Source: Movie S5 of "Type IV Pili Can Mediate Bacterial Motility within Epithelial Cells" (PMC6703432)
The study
The authors infect cultured human epithelial cells with the bacterium Pseudomonas aeruginosa and use live imaging to study how bacteria inside the host cells behave, comparing bacterial strains and host-cell drug treatments.

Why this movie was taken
It tests the role of the host cytoskeleton. All four panels show human corneal epithelial cells (hTCEpi) infected with wild-type strain PAO1. Grey is wide-field DIC; green is a GFP reporter of the bacterial type III secretion system (T3SS-GFP, plasmid pJNE05), used as a marker for intracellular bacteria. Top left: PAO1 control (DMSO only). Top right: 100 ng/ml nocodazole (depolymerizes microtubules). Bottom left: 0.5 µM latrunculin A (depolymerizes actin). Bottom right: both drugs. Drugs were added at 3 h postinoculation and kept on throughout, with amikacin to kill extracellular bacteria. ×40 magnification, one frame every 10 min; the printed clock (h:min postinoculation) runs from 04:00 to 09:50. Scale bars 20 µm. The cytoskeleton itself is not labelled here.

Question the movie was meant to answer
How do the number and position of green bacteria in the host cells change over time, if at all, and does this differ between the control and the drug treatments?

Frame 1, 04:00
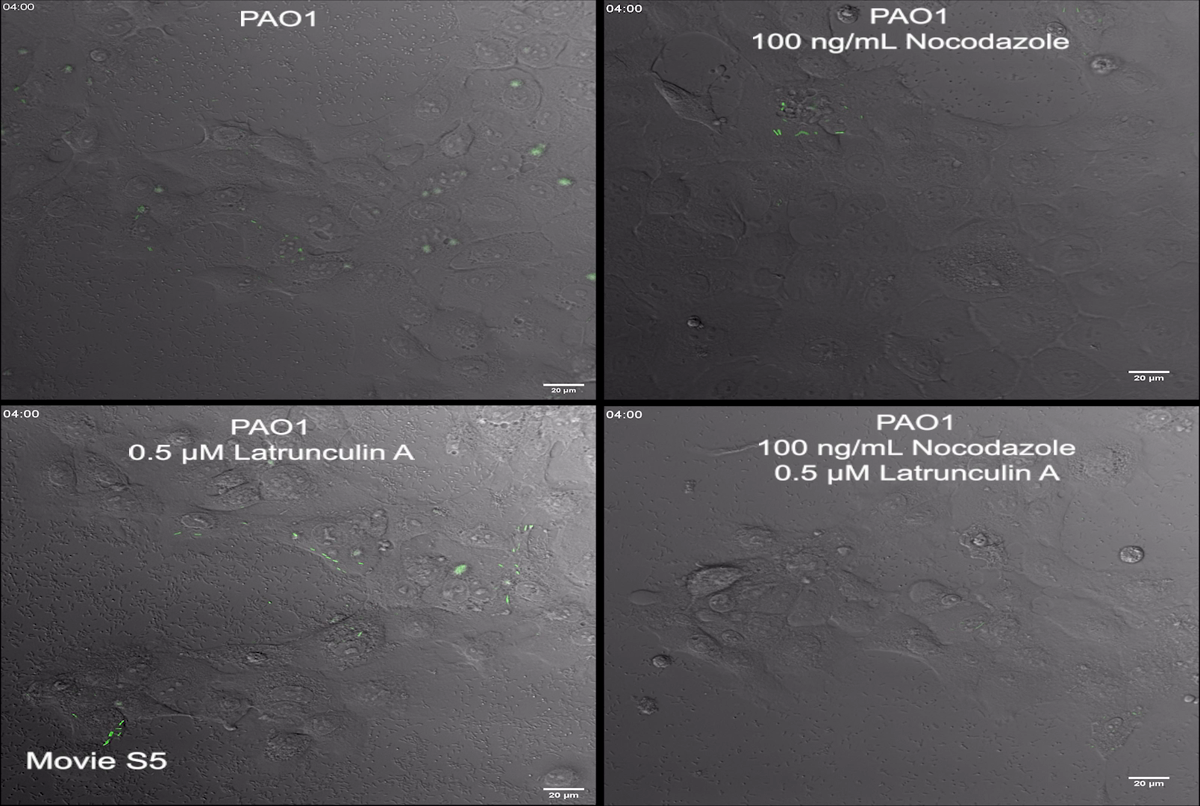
Corneal epithelial cells, flat and spread in a thin sheet, have taken up *P. aeruginosa*, and the movie follows the bacteria that survive inside them. Amikacin enters intact host cells poorly, so it should kill mainly the bacteria outside; the unlit rods lying between cells in DIC are probably those. The T3SS is a needle that injects toxins (ExoS, ExoT and ExoY in PAO1) into the host. From other work, ExoS helps bacteria avoid acidified vacuoles and replicate inside cells (PMC3776860). GFP marks bacteria that have switched on the T3SS genes, so unlit intracellular bacteria would be missed.

The drugs ask whether bacteria need host actin or microtubules to multiply and spread through the cell, or can use their own machinery.

One hour into drug treatment, few host cells hold reporter-positive bacteria. Controls contain a few small rods; their brighter spots are round, blurred and seated among vesicles, so they may be autofluorescent bodies or vacuole-confined bacteria rather than spreading rods. With nocodazole, one cell has separate rods around a region crowded with vesicle-like bodies, perhaps vacuoles. With latrunculin, several cells already carry rods, some strung in lines. With both drugs, almost no GFP is visible. These fields therefore start with unequal loads, so each should be judged against its own beginning.

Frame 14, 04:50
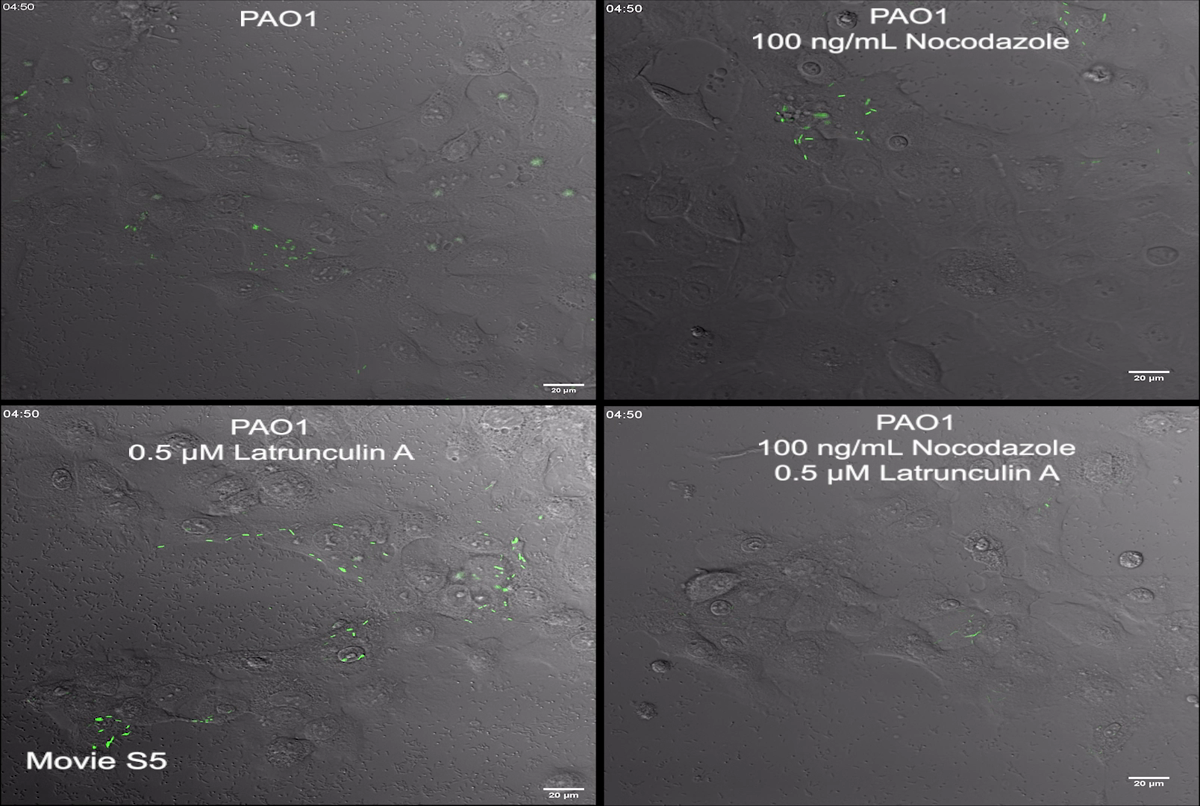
The bacteria are increasing and spreading within the host cells even while a single host filament system is targeted. With nocodazole, the cell that held about ten reporter-positive rods now holds nearly twice as many, reaching tens of micrometres from the vesicle-rich region as separate rods and small groups. Another cell farther away also lights up. With latrunculin, rods multiply in cells already occupied and line a thin cell extension. Division probably supplies many of them, but T3SS genes switching on in dark bacteria, or rods moving into focus, would also raise the count.

Dispersal without clumping suggests that the bacteria move themselves, probably by twitching (pulling with pili): in the study's companion movies pilus mutants form tight clumps while flagellum mutants still spread.

One latrunculin-treated host cell seems to die early. At 04:20 its nucleus abruptly becomes a sharply rimmed oval, and within 10 min most of its rods stop changing place. Elsewhere, permeabilized hosts admit amikacin, and bacterial movement and replication stop (PMC8853526); that probably applies here, though no death dye is present.

Controls show more modest scattering of small rods. With both drugs, a few rods appear in one cell from 04:30, too few to judge spread.

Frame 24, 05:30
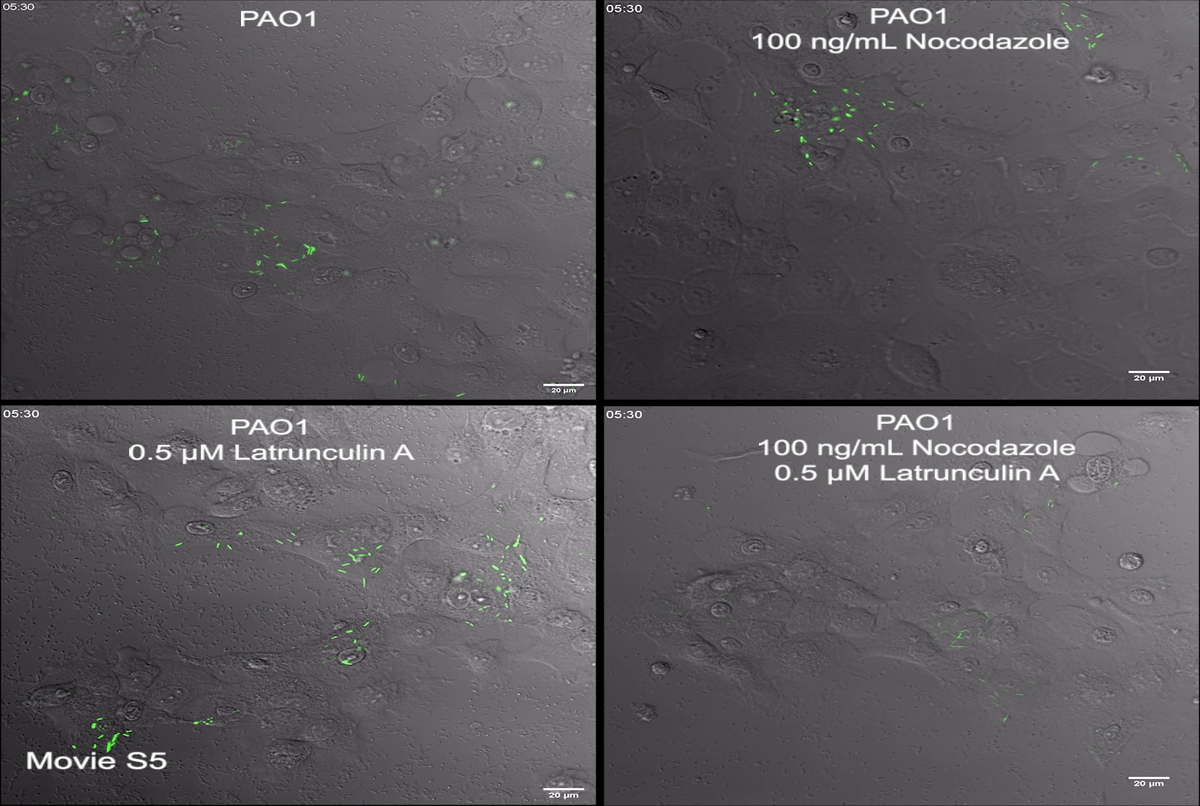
The bacteria continue to multiply and disperse with either microtubules or actin targeted, and the control is now following the same course. In its main infected cell, reporter-positive rods have become clearly more numerous and spread around the cell, with some gathered at one side. With nocodazole, the rods fill more of the space between the vesicle-rich region and the cell's edges, and their changing arrangement fits active movement more than growth in fixed colonies. With latrunculin, the line along the thin extension breaks up early while more rods occupy the broad part of that cell, so the line was not a fixed track. In a neighbouring group of latrunculin cells, however, the rods hold almost the same places from about 05:00. With both drugs, only a few dim rods are added.

Host cells also begin to bleb: rounded, clear bulges appear in the control, transiently with latrunculin, beside the main nocodazole cell by 05:10, and by 05:30 with both drugs. In other work ExoS activity is needed for such blebs (PMC3776860). Their presence in the control argues against a purely drug effect. A few control neighbours show sharply rimmed nuclei as they bulge, so early death is likely for some. No rods are evident inside these blebs.

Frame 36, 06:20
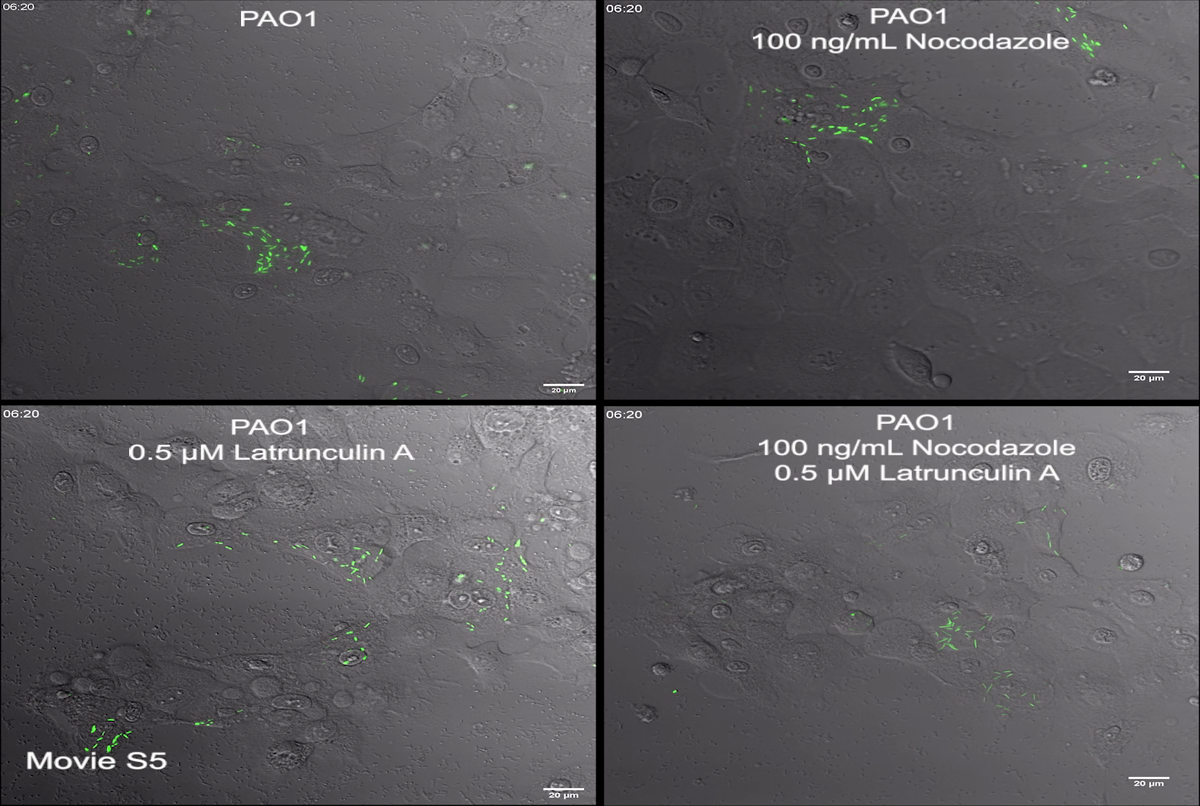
The bacteria now also multiply with both filament systems targeted. In the doubly treated cell that held a few dim rods, a loose group of roughly twenty or more has built up, and fainter rods appear in neighbouring cells. They are scattered over about 20 µm rather than packed into a tight colony, so neither intact actin nor microtubules seems strictly required, although drug action is not verified here. The late start probably reflects a smaller initial load.

The control's main cell roughly doubles its rods in 50 min, which fits division plus some new T3SS expression, and they spread in a band through the cell. With nocodazole, rods leave the vesicle-rich region sparser and form curved rows, probably following host boundaries, while another cell fills with strung-out rods.

With latrunculin the total no longer rises, and cells differ. Rods still rearrange in the broad cell until about 06:20, when its nucleus becomes sharply outlined; in two other infected cells they have stayed almost fixed. Stalled bacteria in dying hosts, rather than the loss of actin, could explain this plateau.

Blebbing grows around latrunculin-treated cells and returns with both drugs. Beside the main nocodazole cell, the neighbour that blebbed has shrunk around a small dark-rimmed nucleus, so host injury is mounting.

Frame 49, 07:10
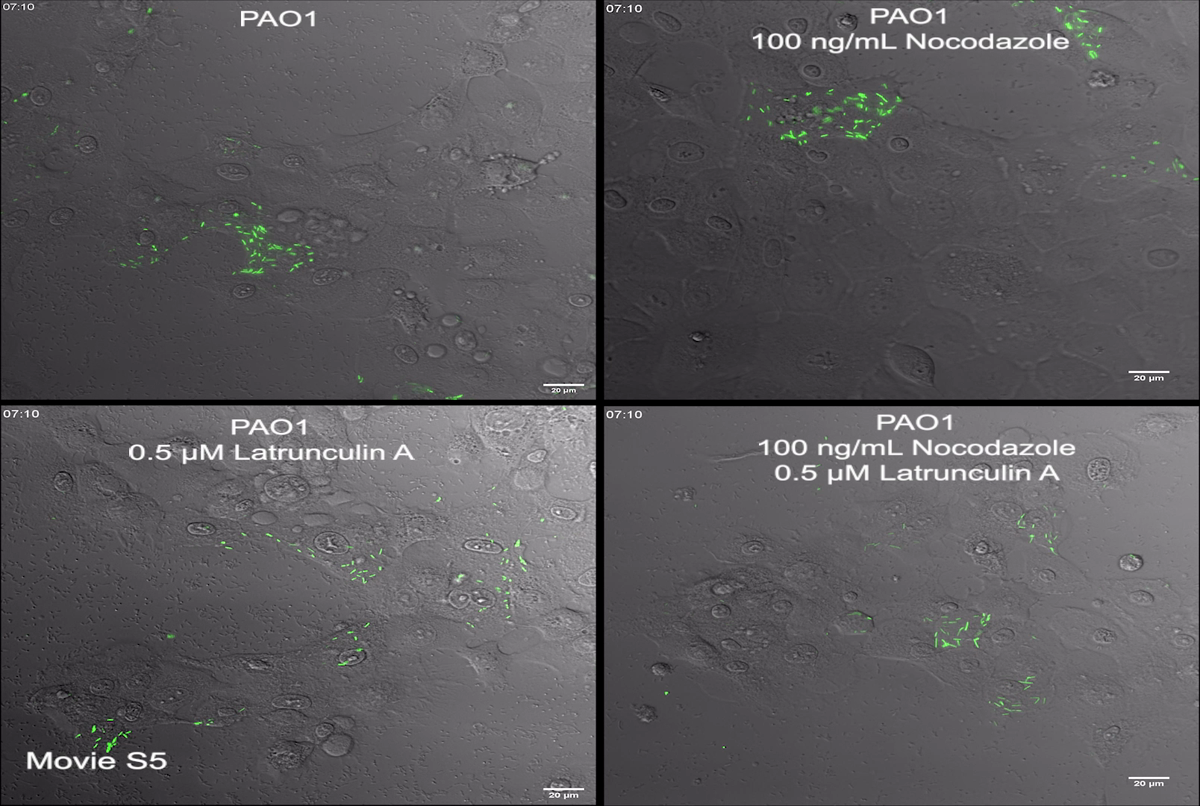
The bacteria keep filling most of the cells they already occupy, while some control host cells begin to collapse. With nocodazole, the main infected cell gains heavily: its reporter-positive area nearly doubles in 50 min. The rods change places and directions: the curved row beside the shrunken neighbour is gone and rods now collect along the cell's lower margin. Blurred rods over the cell's middle suggest they also spread in depth. This reshuffling without colony formation again favours bacterial motility, with host flow still possible.

With both drugs, rods brighten and spread toward the borders of the main cell, and two neighbours become more clearly positive.

In latrunculin cells the bacteria have stopped gaining and their signal starts to fall. In the broad cell, whose nucleus has now become a sharply rimmed oval, the rods also come nearly to rest from about 06:40. Movement and growth therefore fail together there, as expected if the host has become leaky to amikacin.

In the control, one cell retracts from about 06:40, blebs and trails a beaded process; another shrinks and then blebs. These cells show only a dim round spot or none, so host injury does not simply track visible bacterial load. Unlit bacteria or earlier toxin injection could explain this. The heavily loaded nocodazole cell stays spread without obvious blebs.

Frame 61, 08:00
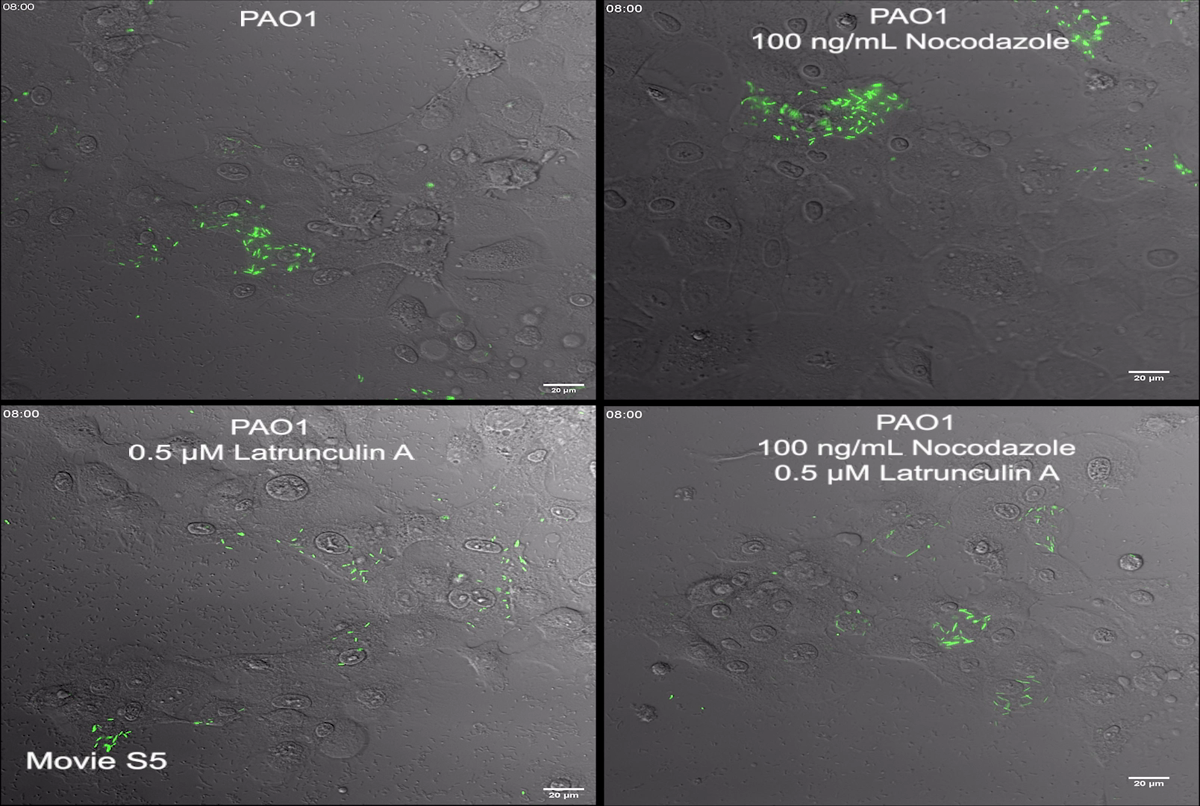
With nocodazole, the bacteria keep multiplying and mixing in the main infected cell, while in the control's main cell they come almost to rest. The nocodazole cell gains clearly more reporter-positive rods, with separate rods pointing in many directions. They crowd toward one end, partly out of focus, yet stay sparse in the vesicle-rich region. Loss of microtubules, if the drug worked, has therefore not confined them. From about 07:50 an arc that probably outlines the nucleus becomes visible in this cell, a possible first sign of injury. Two neighbours without visible reporter form rounded, bleb-like bulges, and one keeps a dark-rimmed nucleus.

Control rods change place little from about 07:30, just as their host's nucleus becomes outlined, and their number stops rising. Latrunculin rods are already largely still. Because the untreated cell stalls too, the arrest is not simply a drug effect.

With both drugs, the main cell's rods keep moving: they regroup along one margin by 07:40 and then loosen. In one neighbour rods follow the rim of a small retracted cell body; in another they edge a rounded bulge that forms beside the nucleus by 07:50.

Lone reporter spots away from loaded cells appear for single frames, probably bacteria drifting or swimming outside; escape from a host cell is possible but was not seen.

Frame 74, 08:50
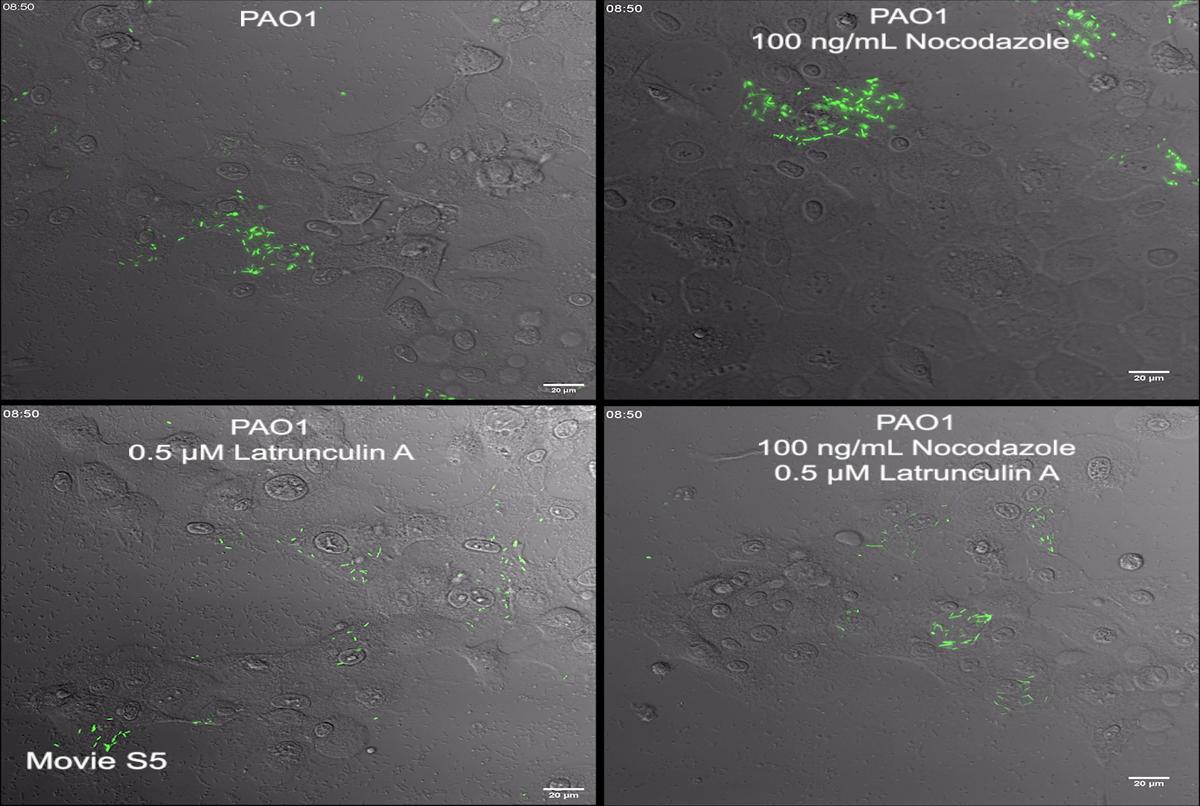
The bacteria now stop increasing in every condition, but only some still redistribute. In the main nocodazole cell, the reporter-positive area levels off by 08:10 and rods move less between frames than before. Part of the population gathers along the lower margin, lining up nearly end to end by 08:50. The host boundary probably guides these rods, though division in a tight space could also make such a row. In another nocodazole cell, whose nucleus keeps its soft outline, rods move freely and a strung-out line contracts toward one side.

With both drugs, rods in the main cell spread from one margin around its border until about 08:30, then settle. The rounded bulge in a neighbour subsides and its rods scatter, so they were not fixed to a vacuole lining. One bacterium there is about 8 µm long, perhaps a filament that has not divided; it shifts along and beyond the former bulge, then stays put.

Control and latrunculin rods stay almost fixed, and latrunculin signal keeps falling. Arrest in leaky hosts exposed to amikacin is a simple explanation for both the standstill and the plateau; crowding, nutrient limits or photodamage could add to it. Control neighbours that blebbed now have smoother, retracted outlines with distinct nuclei, which could be cells after lysis.

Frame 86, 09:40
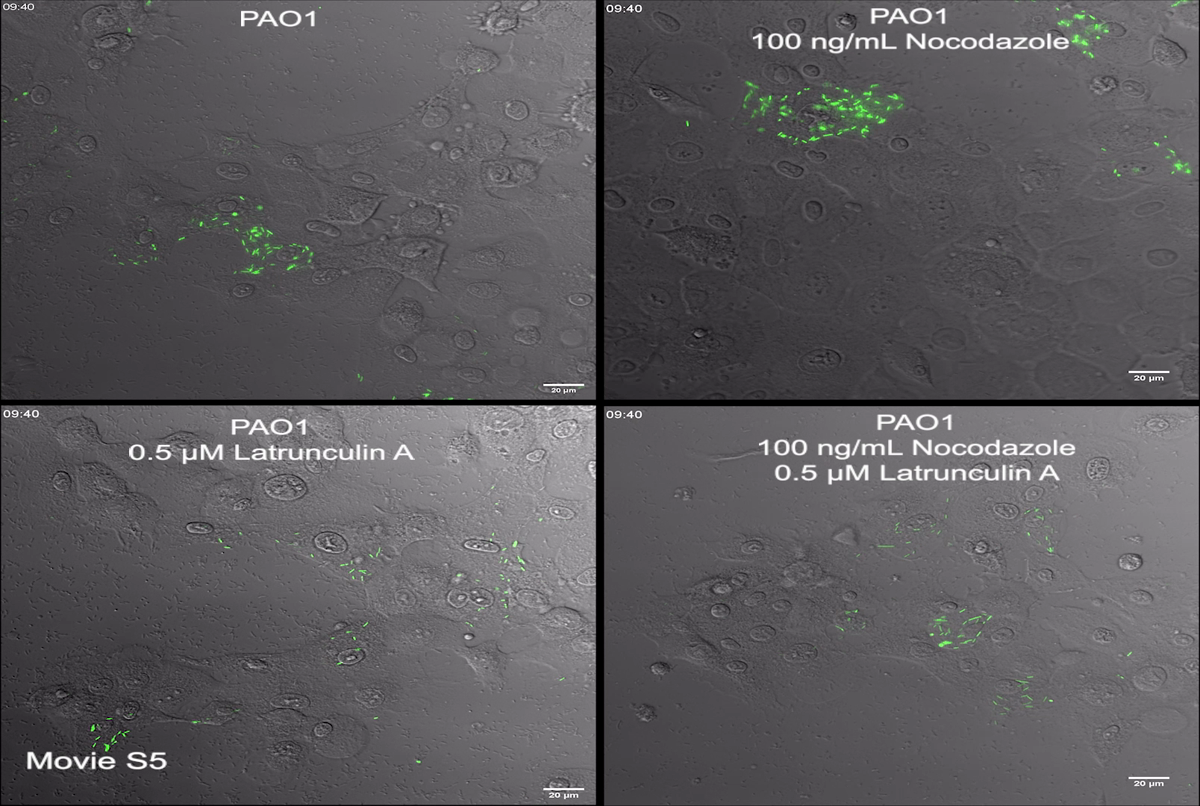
The bacteria have come largely to a standstill, and their visible signal now declines slightly. In the control's main cell almost every rod is where it was 50 min earlier, and latrunculin rods also keep their places while some dim or disappear. In the main nocodazole cell most rods hold the same place and length from 08:50 to 09:40, especially near the upper edge, while a minority still move: the row along the lower margin loosens at one end and rods in the crowded end change direction. Bulk host flow would probably have carried all of these together, so individual motility in part of the population fits better.

In another nocodazole cell, with no sharp rim around its nucleus, a few rods separate from the main group by 09:00 and keep rearranging. This contrast supports the idea that bacteria remain active while their host is intact.

With both drugs, the main cell's rods stay along its border with small shifts. Reporter area falls by roughly a fifth with latrunculin and with both drugs, less in the other two. Bacterial death, reporter loss or bleaching could each cause this.

Control host cells continue to be injured: one set of rounded bulges shrinks or disappears while others form on cells with little or no reporter. The loaded nocodazole cell still stays spread.

